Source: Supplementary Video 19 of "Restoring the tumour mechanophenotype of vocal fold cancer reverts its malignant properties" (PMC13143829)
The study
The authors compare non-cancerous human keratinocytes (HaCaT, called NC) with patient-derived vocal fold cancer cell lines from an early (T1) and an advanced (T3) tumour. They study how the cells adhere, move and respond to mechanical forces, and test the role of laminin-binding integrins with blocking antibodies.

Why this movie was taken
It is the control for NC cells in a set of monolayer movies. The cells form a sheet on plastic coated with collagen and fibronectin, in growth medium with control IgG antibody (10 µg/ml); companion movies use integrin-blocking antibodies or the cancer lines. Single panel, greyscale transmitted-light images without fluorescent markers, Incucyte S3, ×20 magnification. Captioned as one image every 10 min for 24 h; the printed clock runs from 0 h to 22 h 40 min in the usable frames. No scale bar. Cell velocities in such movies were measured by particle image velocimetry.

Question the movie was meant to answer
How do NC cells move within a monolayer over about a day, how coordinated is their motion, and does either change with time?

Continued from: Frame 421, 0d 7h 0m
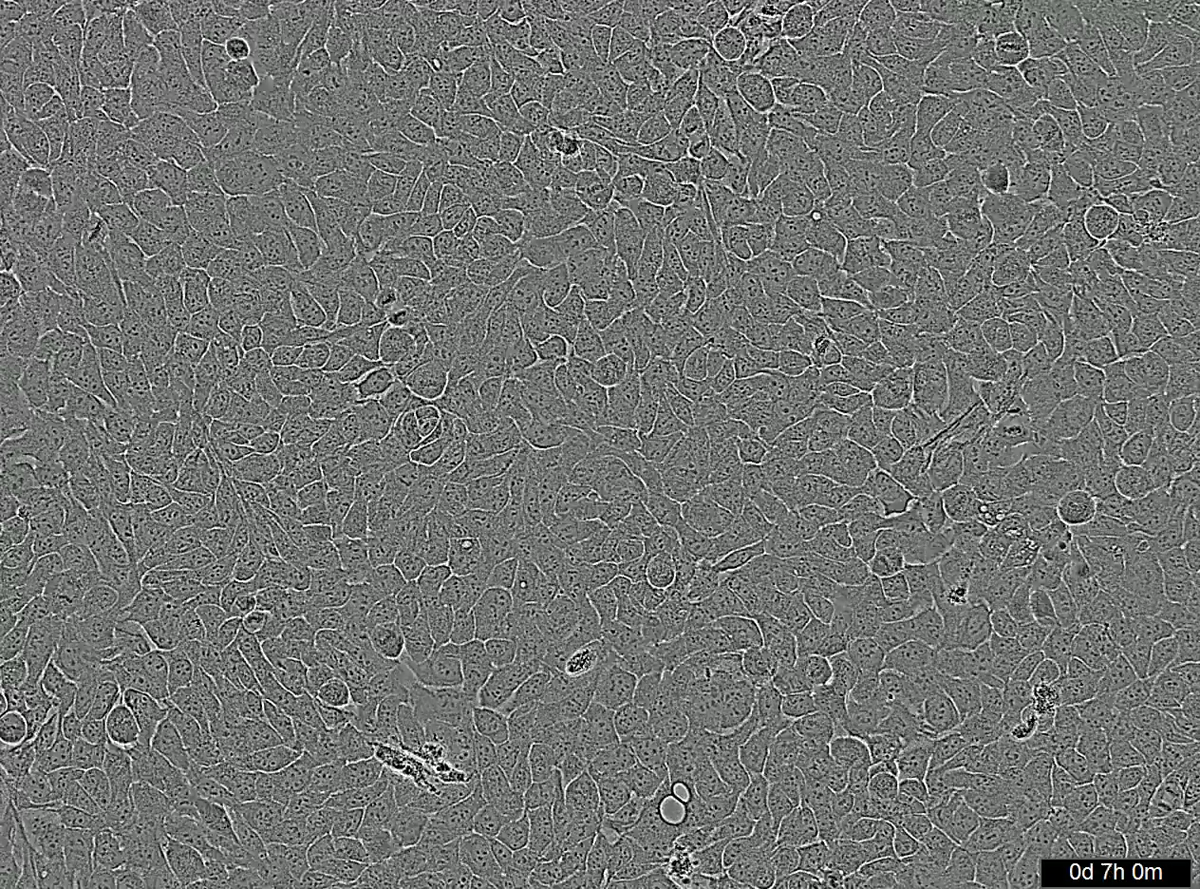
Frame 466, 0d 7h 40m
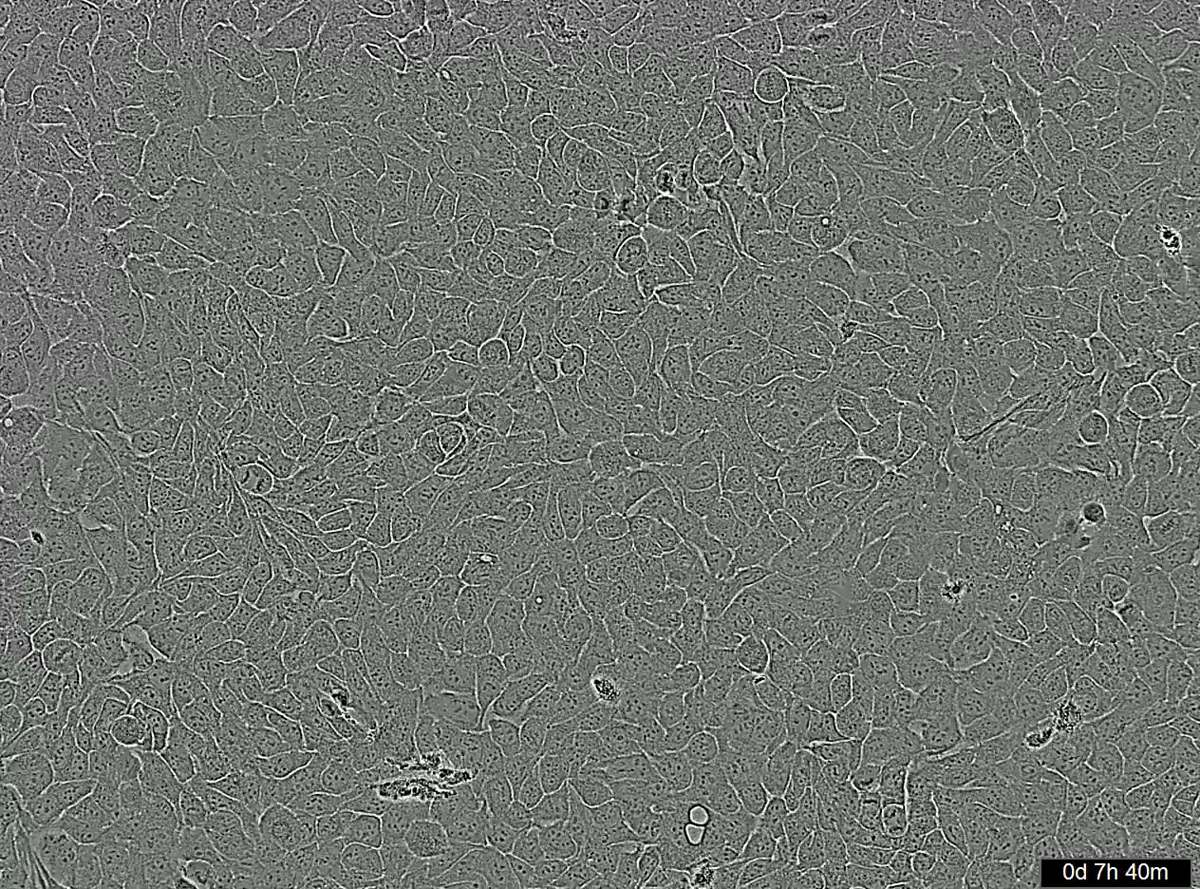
The sheet stays fluid and aligned while its speed holds near 0.8 cell widths per hour: the nested group, vacuole-bearing cell and central clump advance together by roughly half to one cell width, and the flank travels nearly as fast. The fibre-like structure tilts toward level over 30 minutes, then steepens within 10, again without a comparable turn of the surrounding cells, so it probably sticks to moving cells at some points and slips free. A small debris clump below the fibre barely moves although the cells beneath it do; it is another loose marker rather than evidence of a stationary region.

Divisions continue in clusters. Two neighbouring cells near the fibrous debris divide in succession, one becoming a dark pair by 10 minutes and the other by 40, and rounded cells near the upper edge also end as dark pairs, probably daughters. Below the fibre, a sphere stays round for at least 30 minutes, then becomes a small dark ball beside fragments. Its unequal pieces could mean blebbing cytokinesis or death; whether flat daughters replace it would decide.

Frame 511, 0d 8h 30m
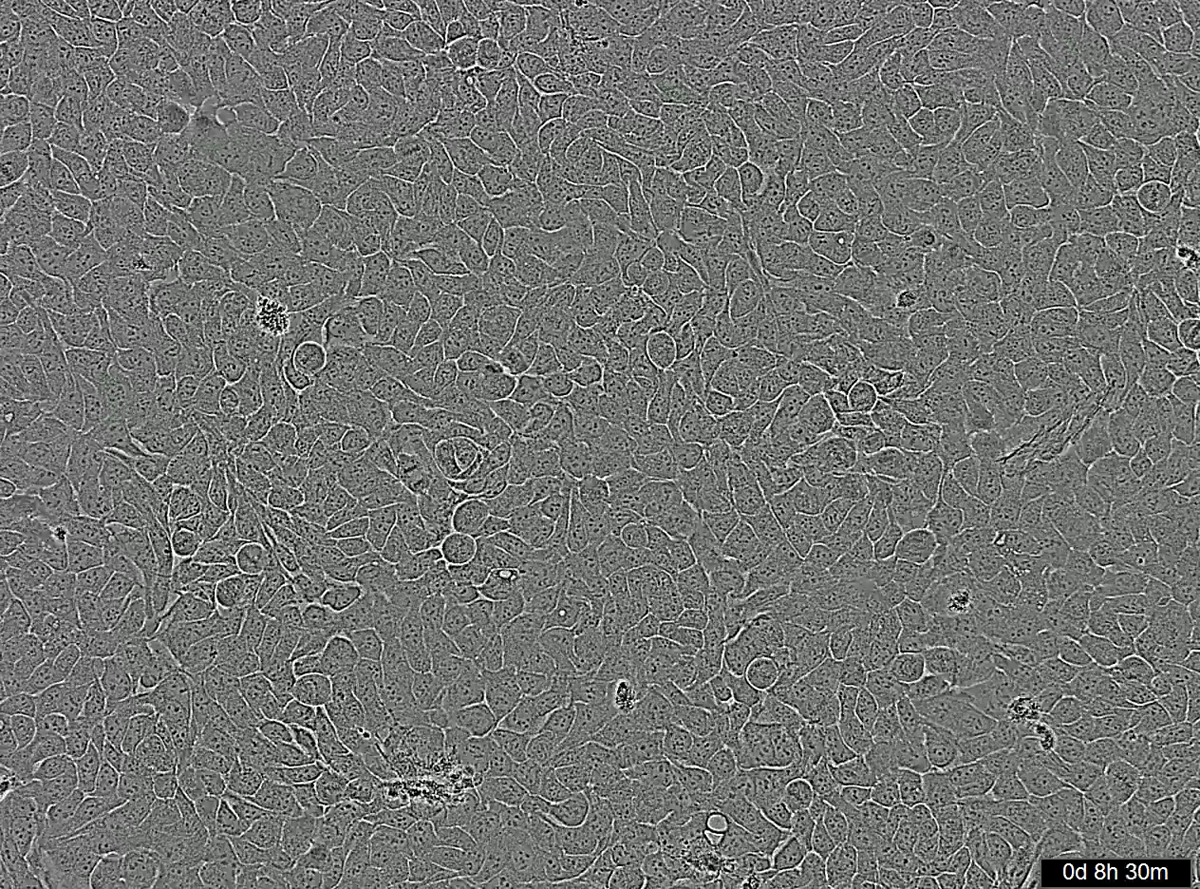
The whole sheet has slowed, to about 0.6 cell widths per hour, yet its cells remain well aligned: the nested group, the central clump and the vacuole-bearing cell advance about half a cell width in 50 minutes, and the flank is no faster. Cells are thus losing speed before they lose their common direction. Growing crowding or firmer adhesion could cause this. The debris pair farther across the sheet turns through roughly a right angle while its larger member moves against the stream, and the fibre-like structure levels, then steepens; the cells under both turn by only a few degrees in all, so these are probably movements of loosely held material.

Below the fibre, flat cells replace the dark ball and fragments within 10 minutes, favouring division over death. A sphere beside the fibre and two neighbours near the upper edge also become dark bodies, then give way to flat cells. Newly rounded cells below the nested group suggest another cluster of mitoses. By contrast, a compact, granular body between these sites persists for at least 30 minutes without respreading, so it is probably a dying cell.

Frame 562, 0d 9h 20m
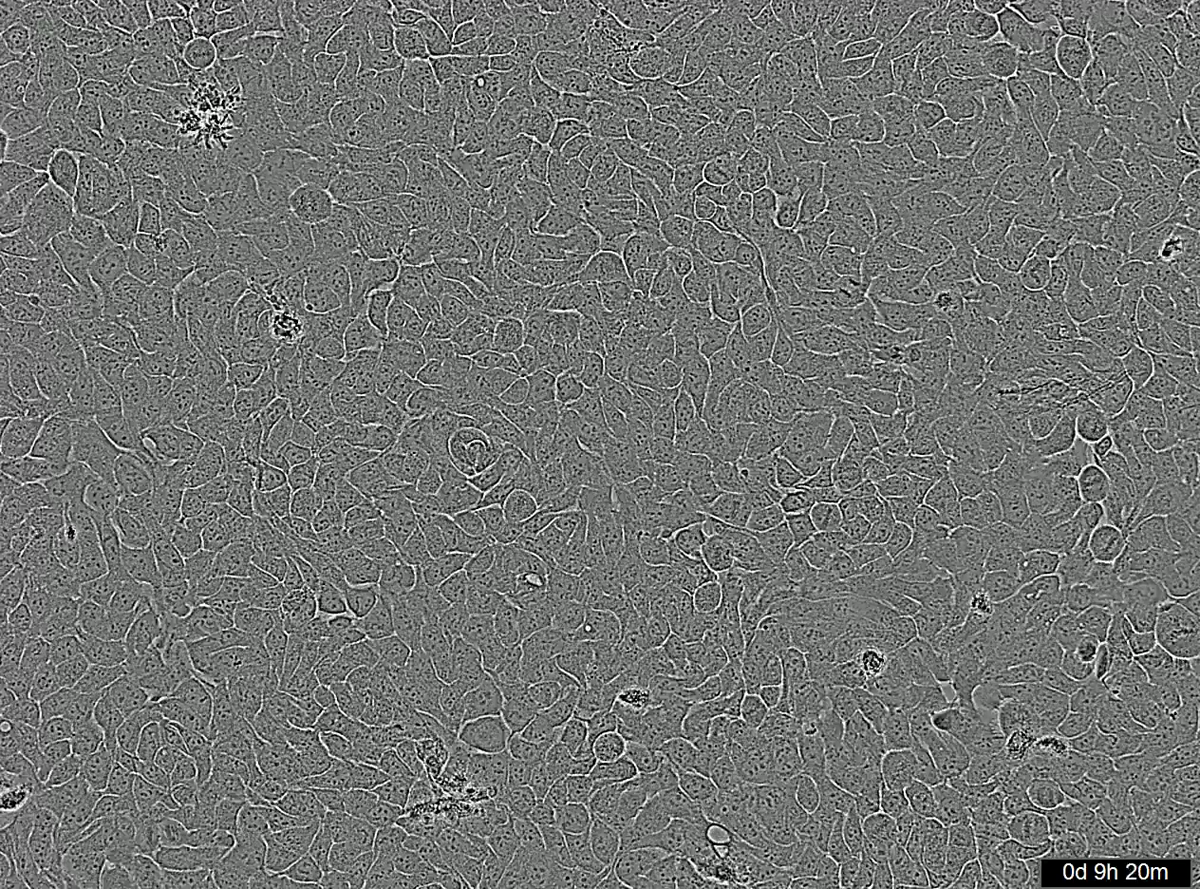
The sheet continues to slow, to a little under 0.6 cell widths per hour, and the shared stream is beginning to loosen: the nested group, central clump and vacuole-bearing cell each advance only about a third of a cell width in 50 minutes, and the headings of the two flanks now differ. The fibre-like structure sweeps from oblique to almost level within 20 minutes, while the cells around it keep their positions and shapes.

Two adjoining round cells above the debris pair meet different fates: one becomes a granular body that persists for at least 20 minutes without respreading, so it is probably dying, while the other becomes a dark pair and then flattens, as in division. The debris pair turns and shifts about a cell width as smooth, thin cells spread beside it, so that spreading may push it. Near the upper edge, a dark, rounded body gives way within 10 minutes to a broad, granular burst that persists and turns spiky, probably a disintegrating cell, though settling debris is possible. Below the fibre, three cells round up in a row, probably another cluster of mitoses.

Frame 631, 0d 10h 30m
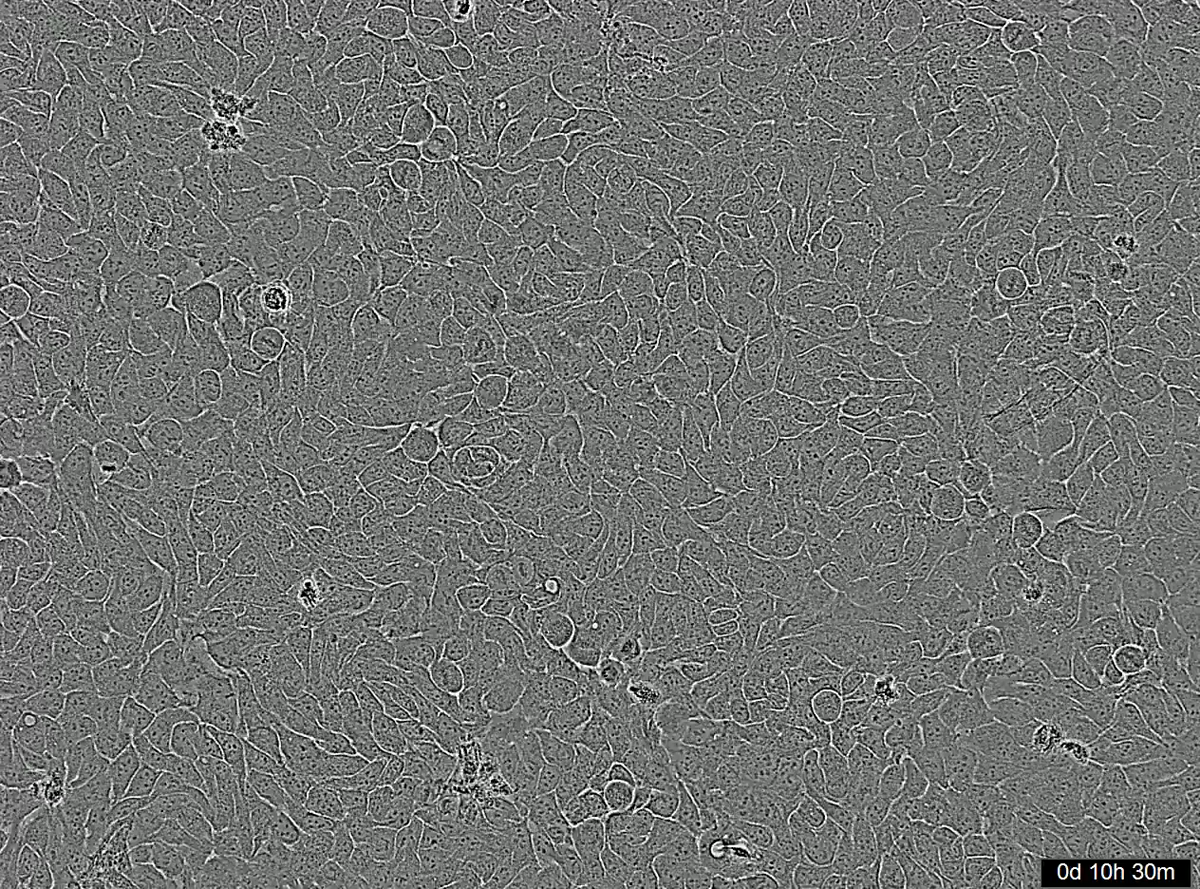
The whole sheet is slowing and losing its common direction: cells move at about 0.4 to 0.5 cell widths per hour, at similar speeds on the flanks and in the centre, but their headings agree much less than before. The nested group and central clump shift only about a third of a cell width in 70 minutes, the vacuole-bearing cell about half. The persistent granular body above the debris pair travels over one cell width, mainly crosswise to its nearest granular neighbour and faster than the cells around it, so it is probably sliding on the surface. The fibre-like structure steepens again.

Dead material is being compacted. A granular body that appears left of the vacuole-bearing cell contracts and persists for about an hour, so it is probably dying, and the spiky burst gathers into two clumps. Nearby, a tailed clump becomes a compact ball ringed by curved cell outlines as its tail fades; a neighbour may be engulfing it, as keratinocytes can, but passive rolling would look similar.

Division continues: beside the burst, one rounded cell shows a plate, then two separated chromosome sets 10 minutes later, then flat cells, so crowding has not stopped proliferation.

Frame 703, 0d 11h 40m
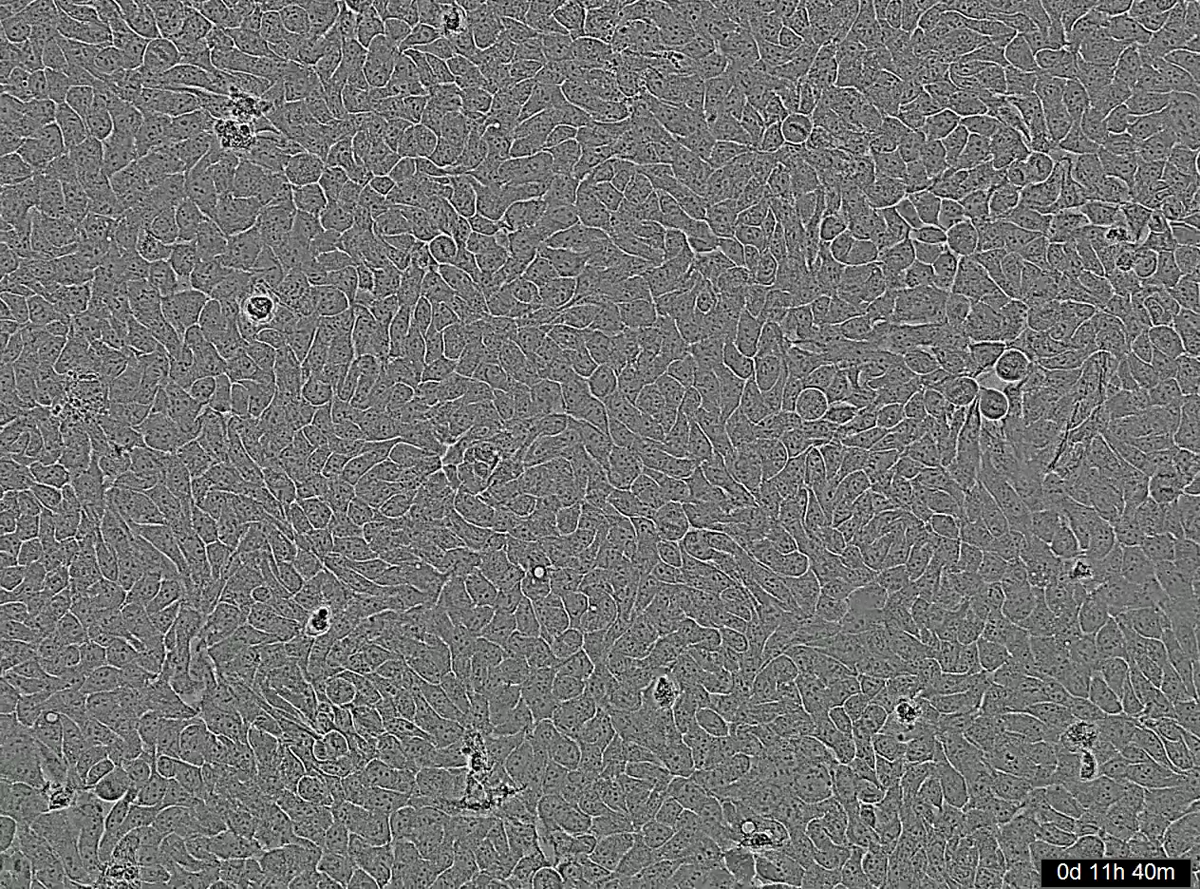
The sheet now creeps, at about a third of a cell width per hour, with little common direction. The flank is no faster than the centre: over 70 minutes the nested group hardly moves, and the vacuole-bearing cell and central clump each shift about half a cell width in diverging directions. Cells therefore still jostle locally after the shared stream has faded. The fibre-like structure rotates to near upright, mostly within 30 minutes after 11:00, and the debris pair turns the opposite way earlier, but the cells beneath the fibre turn by only a degree or so. The granular body above that pair jumps about a cell width within 10 minutes, so it too is loosely attached.

Mitoses come in local bursts. Below the fibre, several rounded cells, some passing through dark pairs, give way to flat cells by 11:00. By 11:30 two new spheres stand beside the fibre around a phase-bright space, with narrow cells converging on them, probably neighbours stretched by rounding. Rounded cells are now fewer overall, but proliferation has not stopped.

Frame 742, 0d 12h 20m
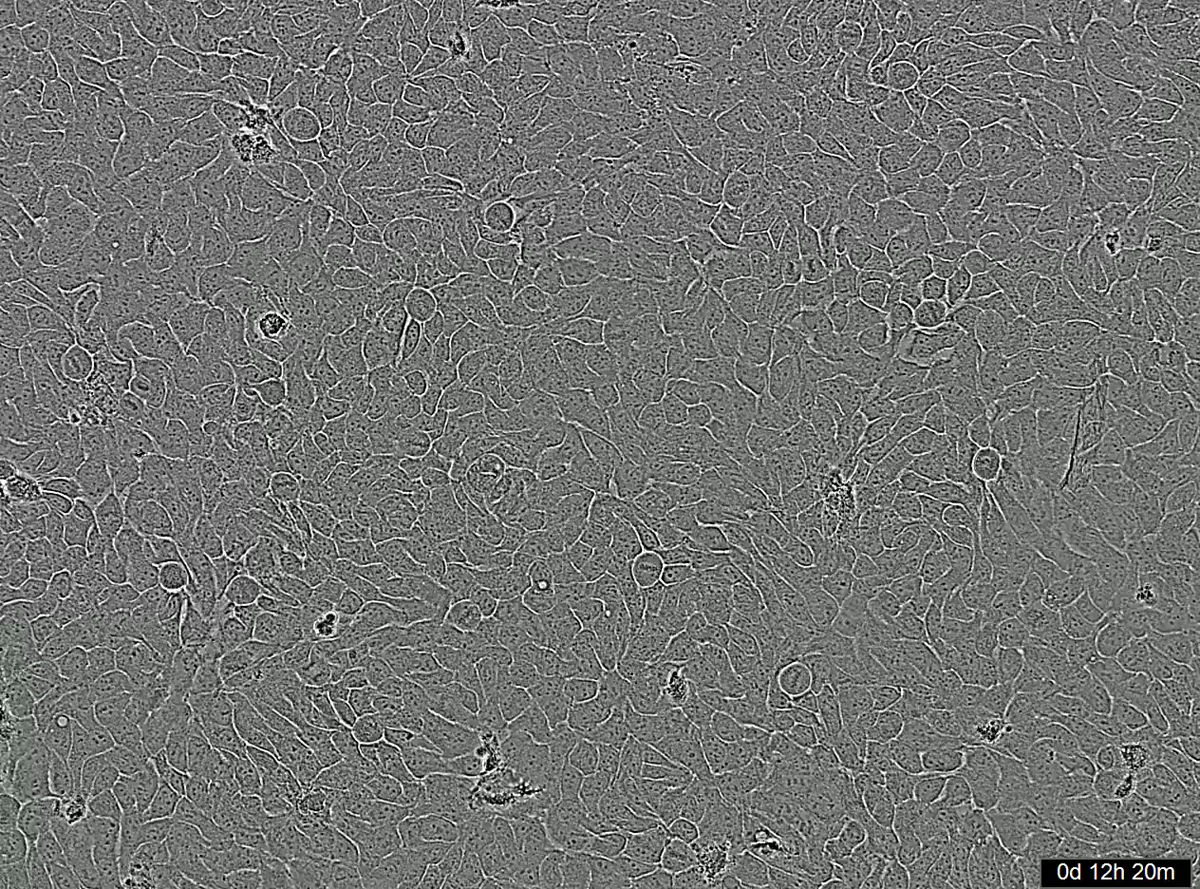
The cells themselves move little in this interval, and much of the apparent outward flow is a shift of the whole view. Between 11:50 and 12:10 every region moves by almost the same amount in the same direction, about a third of a cell width in two steps, which is probably stage repositioning. It accounts for most of the shift of the nested group, vacuole-bearing cell and central clump. In the remaining steps the flank moves outward roughly twice as fast as the centre, but still slowly. Three debris bodies below the fibre travel over one cell width in a common direction and surge at different times, so part of their travel is probably sliding on the surface. The fibre-like structure tilts oblique and broadens by 12:00, then narrows and returns near upright.

Beside it, the two spheres give way by 12:00 to a smooth, star-shaped space that closes over the next 20 minutes, probably as daughters and neighbours spread in. Mitoses are recovering: spheres are scattered through the sheet again, some with metaphase plates, so the fall I noted at 11:40 was a lull. A granular patch that appears in the sheet beside the fibre region by 12:00 and becomes denser may be a disintegrating cell or settled debris.

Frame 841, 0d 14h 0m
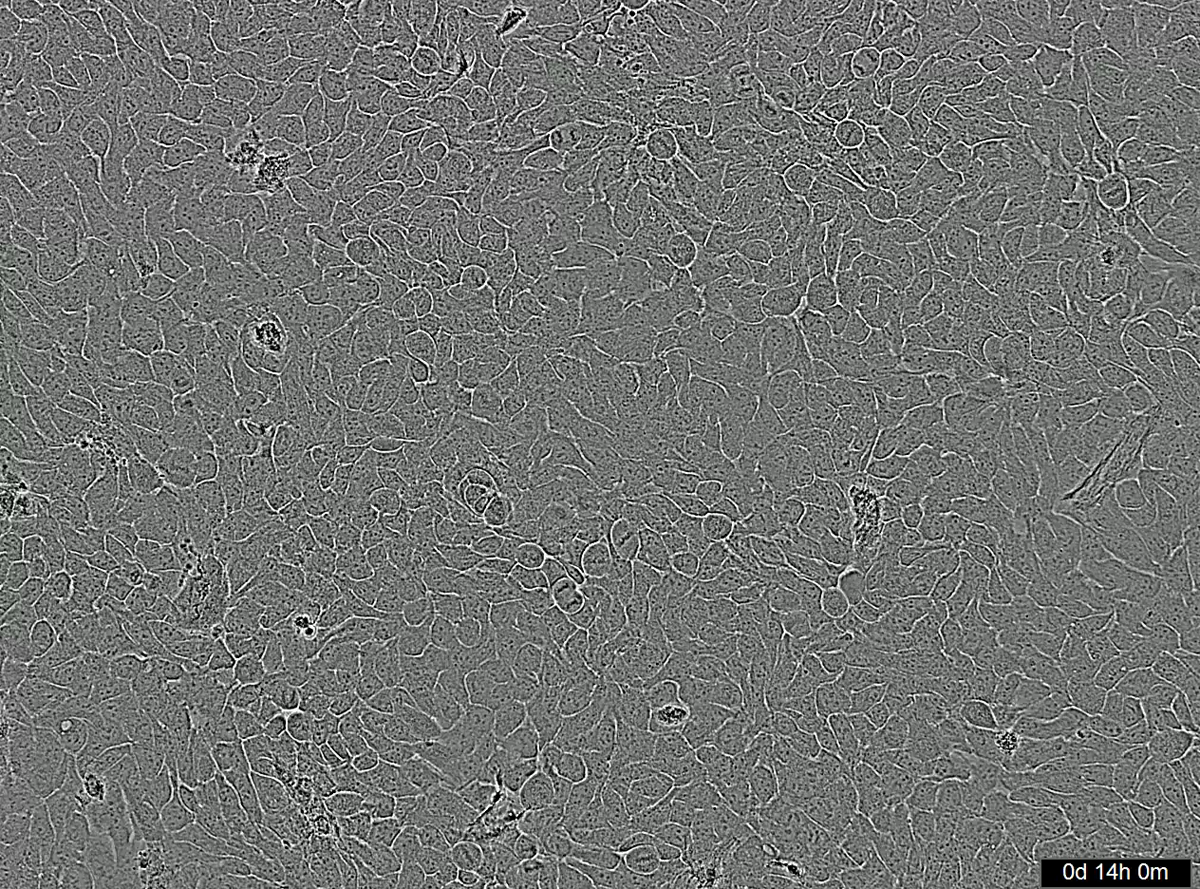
The sheet remains slow, at about 0.3 cell widths per hour: the nested group and central clump move the same way by only about half a cell width in 100 minutes, and the flanks by little more. The fibre-like structure stays near upright until 13:00, tilts by 13:20, then swings almost level within the next 10 minutes before returning to oblique. It turns by about 50° in that step while the cells beneath it keep their borders and turn by less than 1°, the clearest sign so far that it lies loosely on the sheet. Two of the three debris bodies beneath it leave view, probably by sliding off with the outward drift.

Cells near the left edge trade stretched shapes for compact ones. Two rounded cells vanish by 12:50, leaving smooth spaces that probably fill with spreading daughters and neighbours. Below them, long, aligned cells become shorter polygons while a sphere among them becomes a dark, lobed body, so local tension may be easing as divisions add cells. Newly rounded cells also gather near the nested group.

The granular patch beside the fibre region condenses into a sharply outlined body by 13:00 and persists, favouring a dying cell over settled debris. Another granular body forms near the left edge by 13:40, so death accompanies proliferation.

